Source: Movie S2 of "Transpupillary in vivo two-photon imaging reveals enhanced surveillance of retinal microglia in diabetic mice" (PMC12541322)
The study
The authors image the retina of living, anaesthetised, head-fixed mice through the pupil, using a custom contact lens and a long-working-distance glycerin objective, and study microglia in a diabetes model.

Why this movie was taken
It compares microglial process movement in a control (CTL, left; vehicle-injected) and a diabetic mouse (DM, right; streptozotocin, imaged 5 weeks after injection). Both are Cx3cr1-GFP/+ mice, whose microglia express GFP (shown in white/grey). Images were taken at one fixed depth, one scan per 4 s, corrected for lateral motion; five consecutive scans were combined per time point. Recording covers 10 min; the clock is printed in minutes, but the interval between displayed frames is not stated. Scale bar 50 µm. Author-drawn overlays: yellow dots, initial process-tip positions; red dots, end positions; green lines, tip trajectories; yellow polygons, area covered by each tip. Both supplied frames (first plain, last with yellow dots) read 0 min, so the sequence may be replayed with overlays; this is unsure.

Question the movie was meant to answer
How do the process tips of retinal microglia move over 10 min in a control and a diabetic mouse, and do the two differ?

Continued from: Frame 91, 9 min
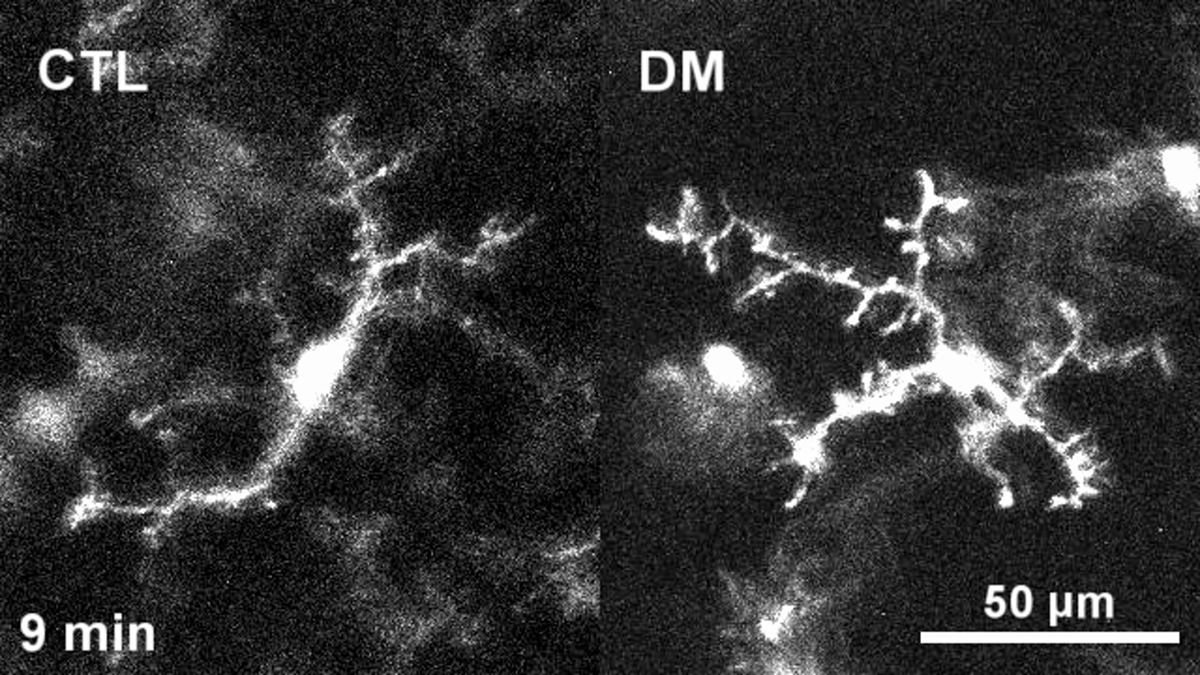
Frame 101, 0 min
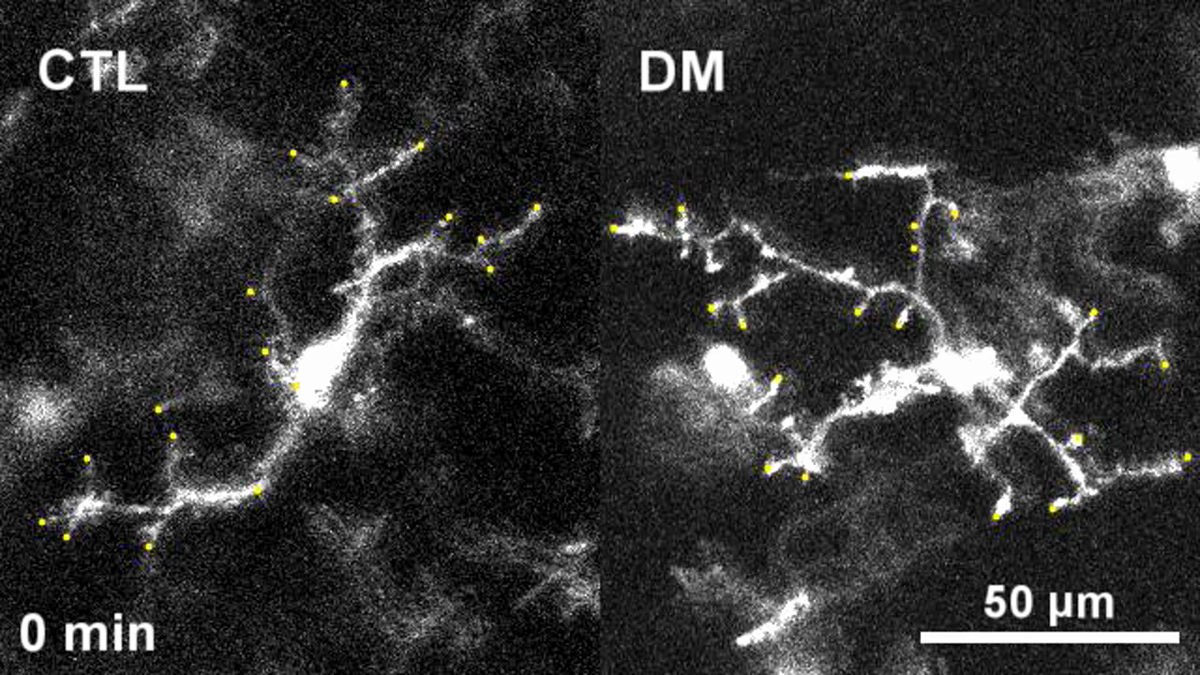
The sequence has restarted at 0 min, so neither microglion has regrown its lost processes; the yellow dots mark the tips the authors will follow. Set against this start, the 9 min state shows net change beyond local back-and-forth. The diabetic cell lost nearly all of the thick bent arm on its ascending process, roughly 13-14 µm. The outward twig of its lower-right cluster shortened by about 16-19 µm, the twig beside the neighbouring GFP-positive body drew back by about 12 µm, and the far end of the lateral process by about 7 µm. Meanwhile the downward lower-left twig grew 6-7 µm, and twigs of roughly 6 and 3 µm extended from two marked sites where the ascending shaft was nearly bare, probably through local actin assembly.

The control cell lost about 5 µm at the top and 3-5 µm at its far lower tip, though its fainter ends may partly reflect focus. It also gained: the curved thread between soma and lower arbor reached about 5 µm farther, and a new side twig arose on the fine process beside the soma. The dots sample 18 tips on the control cell and 19 on the diabetic one, but one cell per condition still cannot establish an effect of diabetes.

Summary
Retinal microglia monitor tissue from a fixed soma and trunks by extending and retracting fine tips, a process known elsewhere to rely on actin remodelling; in retinal explants, extracellular ATP speeds it (PMC3026789). From 0 to 9 min, both cells stayed ramified, neither migrated, and neither arbor converged on a target. In the diabetic cell, three tips withdrew a long way: the outward lower-right twig, mostly between 2 and 5 min (16-19 µm in all); the bent arm of the ascending process, steadily and almost gone by 8 min (13-14 µm); and a twig beside a neighbouring GFP-positive body (about 12 µm by 8 min). Meanwhile side twigs grew from the ascending shaft (clear by 5 and 8 min), and several tips alternated between bulbs and slender points. The control cell lost 3-5 µm at its upper and far lower ends, extended a curved thread near its lower arbor by about 5 µm, and sprouted a new side twig beside its soma at 7 min. Gains beside losses suggest local control in both cells, although focus shifts probably account for some faint changes. The later part of the movie replays the same minutes with the authors' tip tracks, then shows the area each tip covered.

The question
Tips in both animals extend and retract within minutes on stable scaffolds, and by the authors' own tracks the typical tip behaves much alike in the two cells. Summed from minute to minute, tips travelled a median of about 10 µm in the control (18 tips) and 9 µm in the diabetic cell (19 tips), or roughly 1 µm per minute in each, and the median outlined area was about 10 µm² in both. The cells differ in a few tips. Three diabetic tips made one-way withdrawals of 12-19 µm, and two of them drew the largest areas, about 60 and 35-40 µm²; no control tip ended more than 6 µm from its start. Diabetic tips therefore moved more persistently in a few places, while control tips went back and forth over short distances. Part of the control path may be position error, because its twigs are dimmer. The movie shows surveillance preserved at five weeks of diabetes. It does not show that diabetes changed it: there is one cell per condition, tips on one cell are not independent, and a single plane hides axial movement. In the companion 30 min control recording, one process grows steadily for several minutes, so persistent movement is not confined to diabetes.

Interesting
1. The diabetic cell's ascending process lost its end while side twigs grew from its shaft (0, 5, 8 min). Membrane or cytoskeletal material might be reused locally. The pairing is clear, but a causal link is a guess. Volumetric imaging with an actin or membrane reporter, plus statistics across many branches, could test it.

2. Tips switched between bulbs and tapered ends, as in the twigs under the lateral process between 5 and 8 min. Bulb-tipped processes also occur in the companion control recording, so they are not a sign of diabetes in themselves. Bulbs could be stores for protrusion, pauses or contacts with neurons. I am fairly sure of the shape changes but not their role. Faster imaging with F-actin and synaptic labels would help.

3. The diabetic-cell twig close to the bright neighbouring GFP-positive body withdrew in steps along its own bent shaft: shortened at 3 min, a stub at 5 min, gone by 8 min. Contact-dependent repulsion between microglia could explain this, with low confidence because contact is unproven and two twigs far from any visible neighbour withdrew just as much. Two-colour sparse labelling in 3D, or removing the neighbour by laser with damage controls, could test it.

